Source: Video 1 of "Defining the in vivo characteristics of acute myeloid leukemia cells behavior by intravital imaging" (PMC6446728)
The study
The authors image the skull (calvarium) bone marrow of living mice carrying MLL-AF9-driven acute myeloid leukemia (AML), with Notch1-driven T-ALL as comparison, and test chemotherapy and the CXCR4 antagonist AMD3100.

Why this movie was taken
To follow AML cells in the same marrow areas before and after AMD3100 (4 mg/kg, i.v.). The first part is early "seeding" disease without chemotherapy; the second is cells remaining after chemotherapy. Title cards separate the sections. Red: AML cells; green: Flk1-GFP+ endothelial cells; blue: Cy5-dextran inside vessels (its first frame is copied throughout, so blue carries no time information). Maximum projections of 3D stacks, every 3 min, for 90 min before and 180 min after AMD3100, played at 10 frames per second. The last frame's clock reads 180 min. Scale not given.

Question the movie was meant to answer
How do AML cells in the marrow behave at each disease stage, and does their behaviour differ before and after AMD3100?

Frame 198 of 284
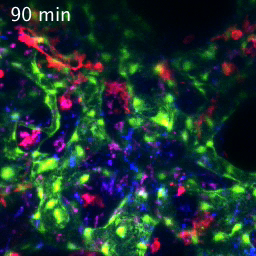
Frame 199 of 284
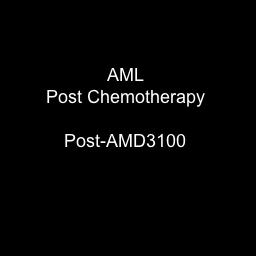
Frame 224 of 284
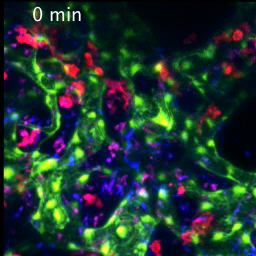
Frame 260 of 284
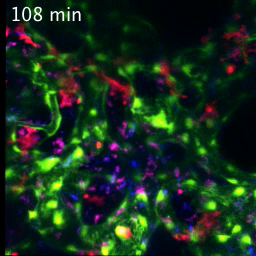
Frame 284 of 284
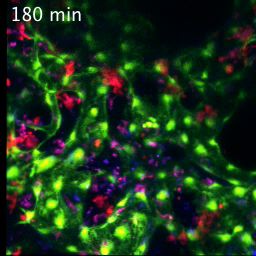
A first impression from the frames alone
A single Flk1-GFP-positive body collapses abruptly into a row of beads while its neighbours stay intact. Seen: the body kept its stellate, fibre-edged form through the whole baseline and until about 117 min after AMD3100. It then pulled in its processes, condensed by about 126 min, and was a short row of bright beads by 174-180 min. Adjoining Flk1-GFP-positive bodies kept their shape. A leukemia-positive process reached it only late, after condensation had begun. Known: retraction, condensation and beading are typical of apoptotic fragmentation. Inference: delayed single-cell endothelial death in chemotherapy-injured marrow, which could locally open the vessel wall. The trigger (chemotherapy, leukemia, drug or light) is unknown, and the body could be a non-endothelial Flk1-positive cell.

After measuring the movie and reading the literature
One vessel-type marrow cell shrinks and breaks up
In leukemic mouse marrow after chemotherapy, one very bright cell carrying a vessel-cell marker (1 of 79 green patches followed in that section) pulled in its arms, rounded up and about 50 minutes later broke into several beads; this looks like a single cell death of a kind the same group had already noted in leukemic marrow.

The decisive tests for this finding, a death marker, the z-stacks, live dextran and untreated controls, cannot be run on this movie. What follows is one event, 1 of 79 green patches followed in its section.

Bone marrow vessels are lined by endothelial cells, which this study marks green with Flk1-GFP. The cell in question was very bright and triangular, in marrow treated with chemotherapy and then AMD3100. It stayed at the same spot through the 90 min before the drug and about 117 min of recording after it, with a slowly changing outline. Between 120 and 126 min it pulled in its processes. By 129-144 min it was a compact body with short radial spikes. Its area fell from 219 pixels (frame 262) to 90 (frame 280). It was lobed at 171 min and had split by 174-180 min into several beads, four of them resolved in the last frame. Leukemia material touched it only at about 162-174 min, so it did not start the collapse, though it could have helped the final break-up.

Some measurements weaken the case. Area rose again to 118 pixels as the body split. Integrated red stayed within its earlier range, green was clipped, and all five neighbours lost thresholded area after frame 262, though from frame 224 to 284 the body lost 64% and the neighbours showed no common loss. Drift was read only to frame 264. The scan score was not unique. The conclusion therefore rests on the ordered shape changes, which neighbours did not show.

That sequence is the textbook appearance of apoptosis, and I take it as the death of one cell (about 80%), probably endothelial. The cause is untested: chemotherapy, leukemia, AMD3100 and light all remain open. A leak is not shown; the blue signal is too faded, and contrary to the legend it was not held constant in this section.

No match was seen in five other movies, but only 8 hits in four of them were inspected closely.

None of the source paper's four figures, the passages read or the supplementary text read mentions it; the supplementary figure images were not opened. The same group reported in 2018, with the same reporter and bone, that endothelial cells in AML-burdened marrow occasionally break into small fragments, with endothelial debris in vessels. Marrow endothelial apoptosis after 5-FU and live endothelial fragmentation in zebrafish are also known. What is new is one timed example after chemotherapy and CXCR4 blockade: a good illustration, not a new phenomenon.

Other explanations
1. Body leaves the imaged depth and uncovers beads: needs z-stacks, not available. Against: continuous change in place, still bright, neighbours still sharp by eye. Falling neighbour areas leave some room for a focus change. About 7%.
2. Mitotic rounding or failed mitosis: rounding with retraction fibres fits, four or more unequal beads do not. About 6%; death through mitotic catastrophe would still count as death.
3. Non-endothelial Flk1-positive cell, or phagocyte loaded with green material: unusually bright and stellate. About 25%, compatible with death.
4. Killed or pulled apart by the leukemia cell: contact at about 278-282, retraction already at 264. About 10%; help with the last break-up remains possible.
5. Phagocytic clearance of the beads: they curve over a faint magenta structure in the last frames. Untested, no macrophage label.
6. AMD3100 or light as trigger: untested, one event about 2 h into the post-drug recording.

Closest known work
Nearest: PMC5766835 (Duarte 2018, same group; passages opened). Same: intravital imaging of Flk1-GFP calvarium in AML; reports 'vascular damage caused by EC breakage into small fragments (Movie S2)' and 1-4 um GFP-positive endothelial debris with nucleic acids in vessels. Differs: the passage refers to AML-burdened mice and does not mention chemotherapy or AMD3100 for this event; its movie was not viewed. What is left as new: one timed example after chemotherapy and AMD3100.
PMC8635308 (passages opened). Same: marrow endothelial apoptosis rises after 5-FU, by caspase 3/7 at day 7. Differs: population measure in non-leukemic mice, no live single-cell record in the passages read.
PMC6031709 (passages opened). Same: live endothelial condensation, apoptotic bodies and active caspase-3, with phagocyte clearance. Differs: zebrafish brain vessel pruning.
PMC5598545 (not opened; abstract only). Leaky AML marrow vessels not normalized by induction chemotherapy.

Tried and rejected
Duplicate frames, splices and the frame-260 dip do not explain the event; drift was read only to frame 264. Leukemia contact as first cause was rejected on timing. Area loss as stand-alone proof was dropped because neighbour areas also fell after frame 262, and integrated red as proof of condensation because earlier values overlap. A scan for similar collapses gave no match among 11 inspected hits. A blue-channel leak check showed no local rise but is not sensitive. Pixel size was not given for this field, so sizes stay in pixels.

